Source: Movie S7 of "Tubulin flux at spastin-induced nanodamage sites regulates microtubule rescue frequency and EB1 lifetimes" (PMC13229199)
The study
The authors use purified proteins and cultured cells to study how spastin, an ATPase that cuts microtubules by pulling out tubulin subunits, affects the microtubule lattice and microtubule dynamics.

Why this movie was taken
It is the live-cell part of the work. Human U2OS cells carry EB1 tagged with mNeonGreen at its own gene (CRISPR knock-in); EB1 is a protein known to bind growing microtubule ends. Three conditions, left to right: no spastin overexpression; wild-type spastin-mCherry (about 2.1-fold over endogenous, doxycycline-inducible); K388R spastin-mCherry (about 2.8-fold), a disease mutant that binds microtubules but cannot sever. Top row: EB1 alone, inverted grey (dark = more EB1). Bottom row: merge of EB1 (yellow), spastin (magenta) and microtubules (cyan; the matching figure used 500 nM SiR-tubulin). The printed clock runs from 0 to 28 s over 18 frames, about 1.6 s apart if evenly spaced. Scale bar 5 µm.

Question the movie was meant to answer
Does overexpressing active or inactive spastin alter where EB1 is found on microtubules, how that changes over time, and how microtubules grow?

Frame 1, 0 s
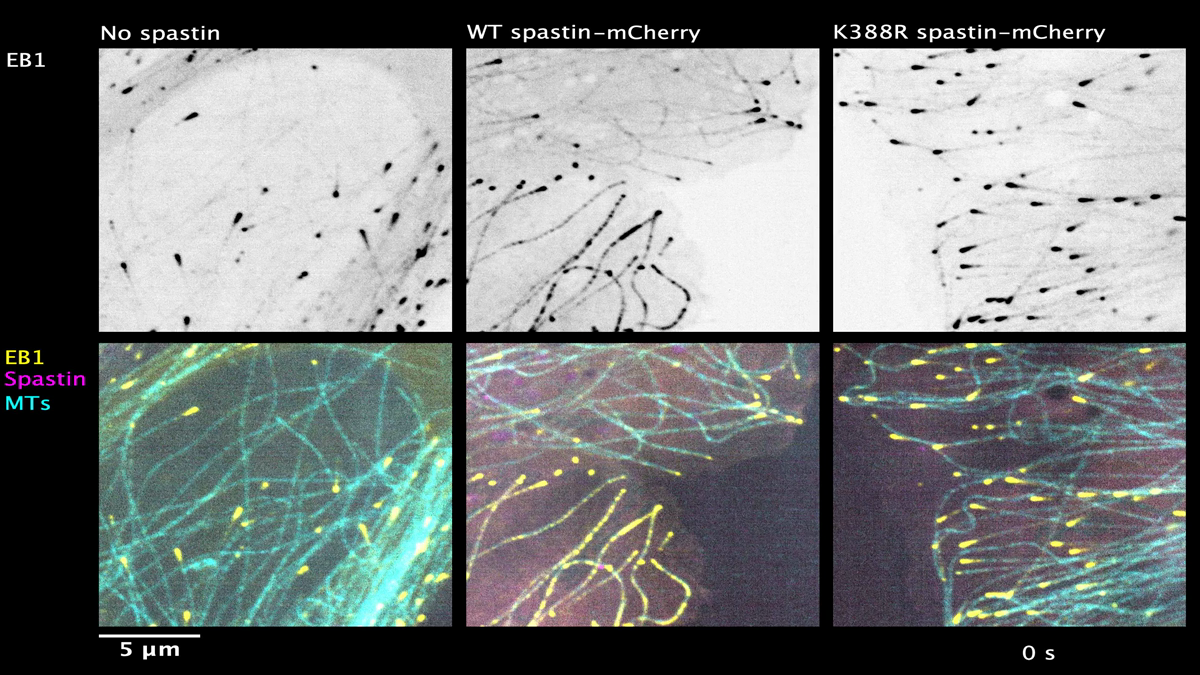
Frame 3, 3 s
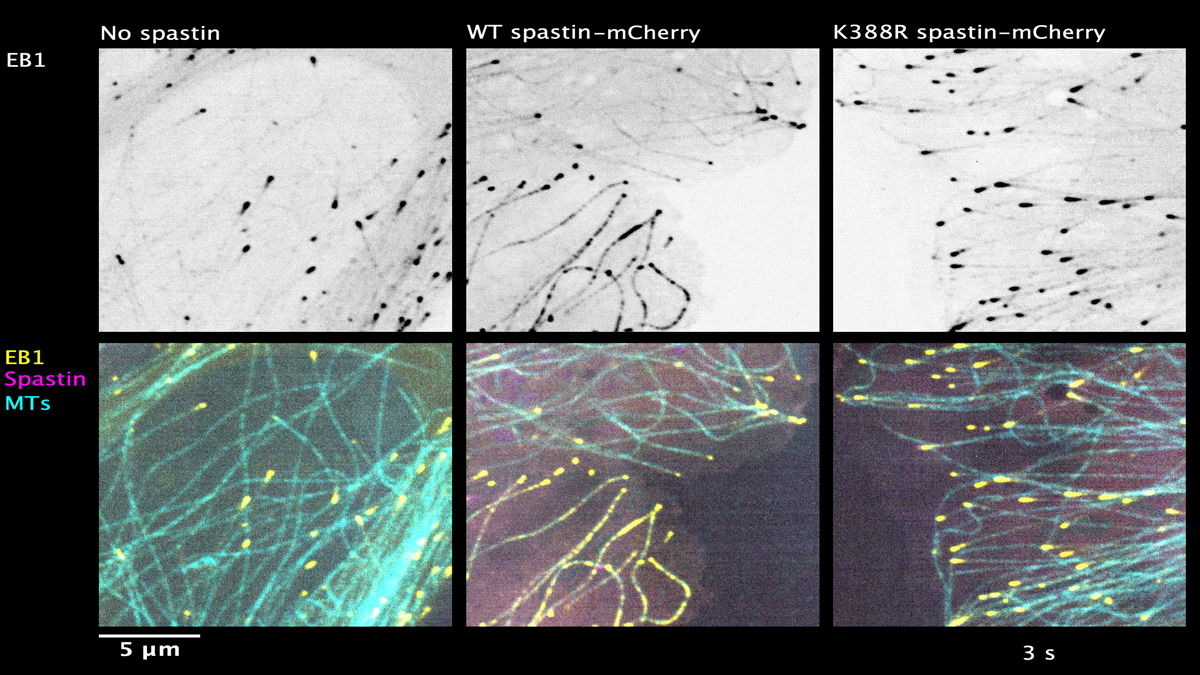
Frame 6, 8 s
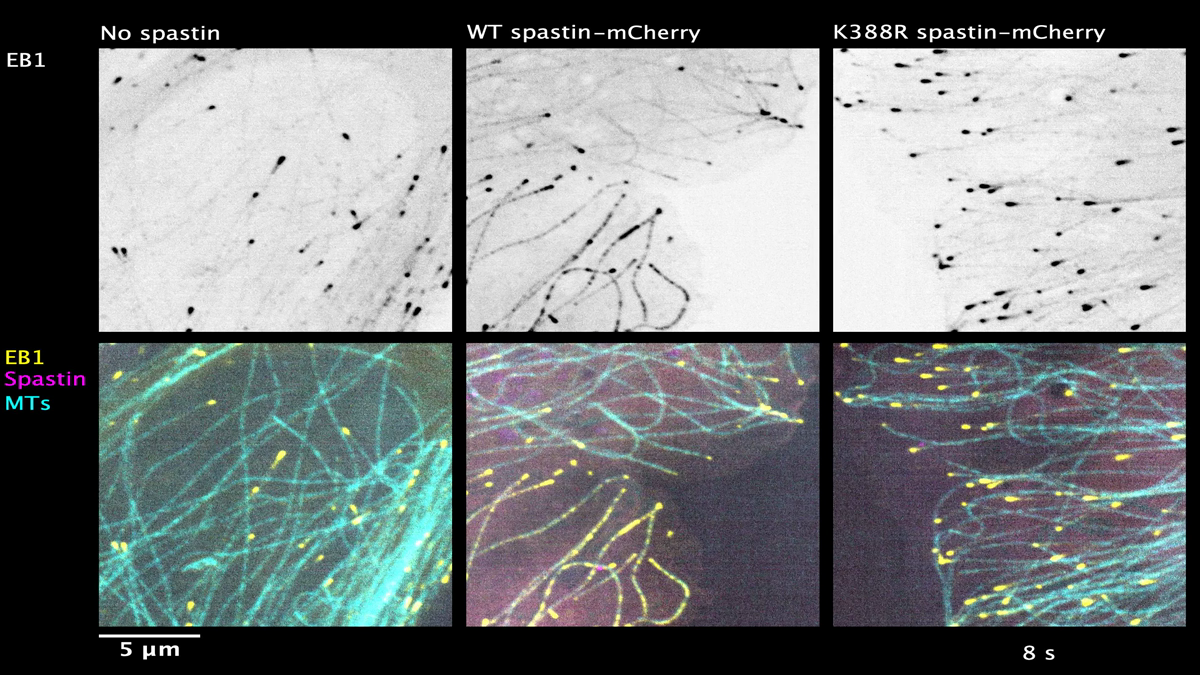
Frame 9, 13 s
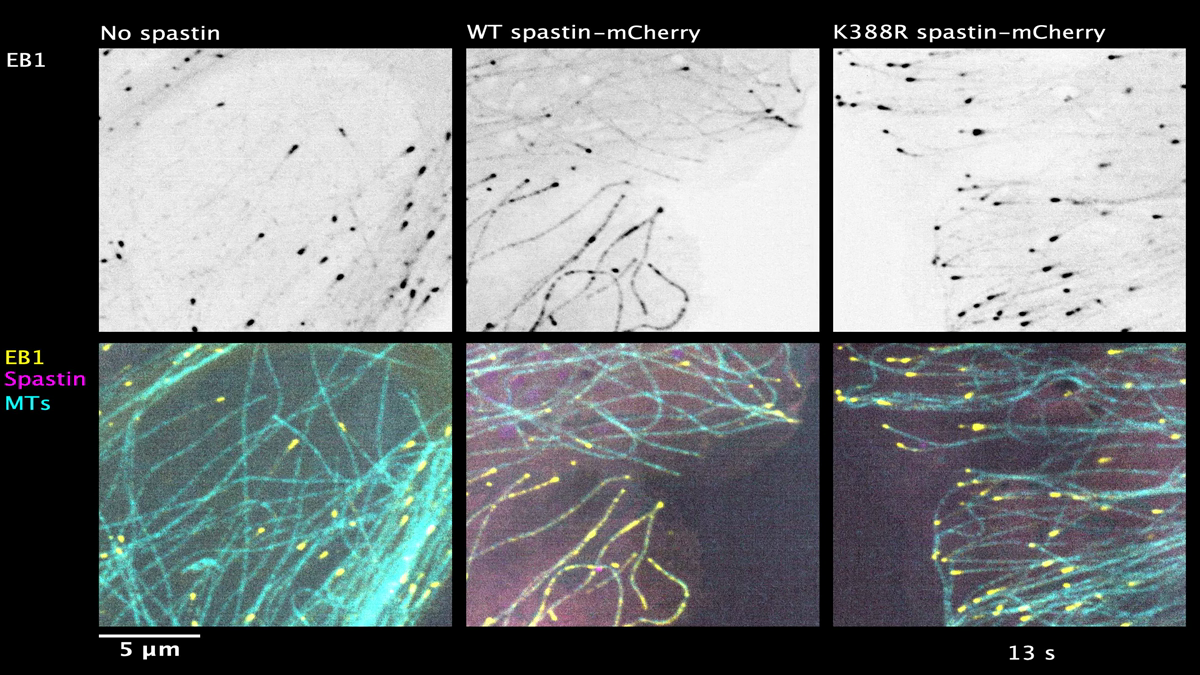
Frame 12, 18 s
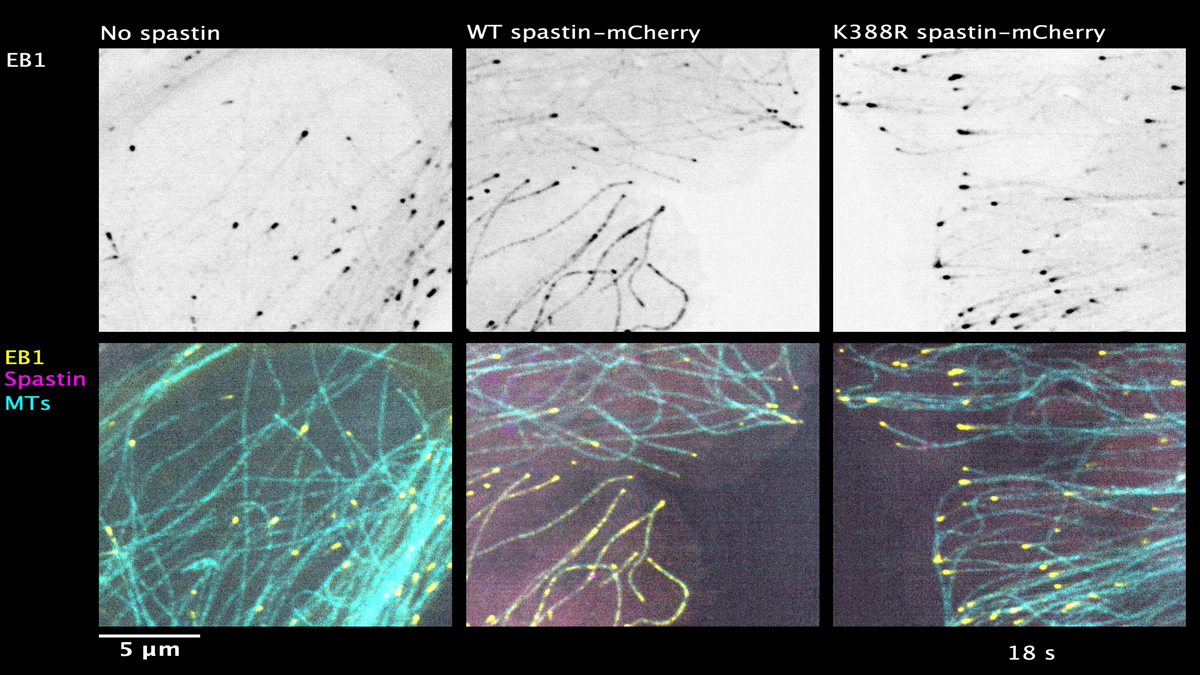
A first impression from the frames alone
Active spastin accompanies long-lived, mostly fixed EB1 beads along microtubule shafts; the non-severing mutant does not. Seen: EB1 decorates micrometres of shaft in beads and stretches from 0 to 28 s, and almost all beads stay in place. K388R shafts stay nearly bare despite higher average expression, and EB1 there stays at tips. Known: individual EB1 molecules remain bound for well under a second, so the sites must last or be renewed. Inference: spastin may remove tubulin at discrete places that are refilled with GTP-tubulin, leaving a shaft that EB1 reads as young. EB1 binding to open, damaged lattice or to a changed lattice conformation would look the same.

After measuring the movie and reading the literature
EB1 patches persist on some spastin-exposed microtubules
In one cell making extra active spastin, three of eight followed microtubules, one curled example above all, kept much of their pattern of patches of the growing-end protein EB1 for about 20 seconds, while the others changed more and a neighbouring cell with as much spastin signal had little EB1 on its microtubule sides.

First, what cannot be tested. There is one wild-type lobe in one movie, no bleaching of single beads, no marker of new tubulin and no filming without SiR-tubulin. K388R shafts are too dim and too crossed by comets for a fair persistence test. Cause and mechanism of persistence are therefore inference.

EB1 normally marks growing ends. In the wild-type lobe it also coats shafts, about four times more than in the cell above it (43.8 against 10.0 units). This is the paper's own result, with the K388R control and many cells.

What remains is time. I followed nine segments on eight lobe microtubules. Three of eight (M2, M3, M4) keep a pattern correlation of 0.62-0.84 over 20 s; none of six comparison shafts does. One curl, M3, is clear: 0.88 between first and last three frames, five of six beads kept. Dimming M3 to the level of its faint neighbours leaves 0.80 against their 0.27-0.35, so background noise alone does not explain the difference, though the noise model is simple.

Several measurements go the other way. No segment is as constant as a fixed pattern plus noise would be. Bright and dim shafts keep similar shares of beads, 14 of 21 and 11 of 18. M2 and M4 only just beat their end-to-end null, and three comparison shafts pass that weaker test too. One bright spot moves half a micrometre, one bar shrinks, one shaft loses its end. M4 has beads at crossings, so overlap may contribute. 'Almost all beads stay' is too strong.

Spastin amount is not sufficient: the upper cell has at least as much mCherry yet little shaft EB1. The paper's plots show the same spread, with some wild-type cells at control level.

The paper calls cell EB1 transient from a 10 s crop that leaves out M3 and M4. Its own purified islands have 1-3 s medians but tails to about 23 s and 60 s, so a long-lived site is not foreign to its model. In Movie S12 five of five microtubules lose most of their pattern by 18 s, with one site lasting about 31 s.

Best reading, about 45%: places damaged and refilled repeatedly, or long-tail islands. Lasting open lattice, SiR-tubulin stabilisation and overlap are live rivals.

The nearest paper is the source itself. New is only a small, uneven persistence in one lobe. FRAP and per-microtubule lifetimes without SiR-tubulin, in several cells, would settle it.

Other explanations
A. Lasting open or altered lattice with fast-exchanging EB1: ~25%. For: EB1 binds disrupted microtubules regardless of hydrolysis state. Against: spastin damage with GDP-tubulin recruits little EB1.
B. SiR-tubulin (taxane-derived, established knowledge; 500 nM with verapamil) stabilises damaged sites: ~18%. For: present here, absent from the growth-rate assay. Against: also in the low-EB1 panels; SiR is weaker where EB1 is strong. Untested for lifetime.
C. Overlaps, crossings, ends of other microtubules: ~12% as main cause. Likely for M4 crossing beads, the moving M1 spot and perhaps the M2 bar, so two of my three persistent microtubules are exposed to it; M3 is not obviously so.
D. Colour mixing: cannot make beads in the EB1-only row; makes the EB1-spastin correlation (M3 0.77) unusable.
E. Microtubule or cell state (age, stalled ends, modification) selects which shafts persist: compatible with A-C. M1 and M2 tips are slower than M5, M8, M9, but n=5 and M1 is not in the persistent group.

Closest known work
Nearest: PMC13229199 (opened; source). Same: spastin-dependent EB1 on shafts, K388R control, in vitro lifetimes with tails. Differs: calls it transient in cells. Left as new: only that 3 of 8 microtubules in one lobe keep much of their pattern for 20 s. PMC6742484 (opened, passages): EB1 prefers disrupted lattice; no spastin, no persistent cell sites in what I read. PMC7280784 (opened, passages): CLASP completes lattice repair in vitro; no EB1 lifetimes. PMC3672205 (opened, passages): VEGF makes EB1 bind all along microtubules; no severing. PMC13751295 (opened, passages): taxanes in U2OS cells release GEF-H1; no EB1 islands in what I read. PMC3260198 (abstract only): slow-hydrolysing islands promote rescue. Searches 13, 14, 29-33, 37 found no report of 20 s EB1 sites in spastin cells; literature outside open PMC not searched.

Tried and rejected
Bead linking with fixed prominence broke on noise; replaced by lag correlation and bead matching. First null (reversed rows) was inflated on short segments. Whole-panel mean mask was inflated by comets; medians used. EB1-spastin colocalisation and between-panel spastin comparison rejected (colour mixing, unknown scaling). A clean bright-persistent versus dim-transient split was rejected: bead counts and lag ratios overlap. 'Persistence goes with stalled microtubules' was not kept: the M3 tip track failed and stalled M1 is not among the persistent three.

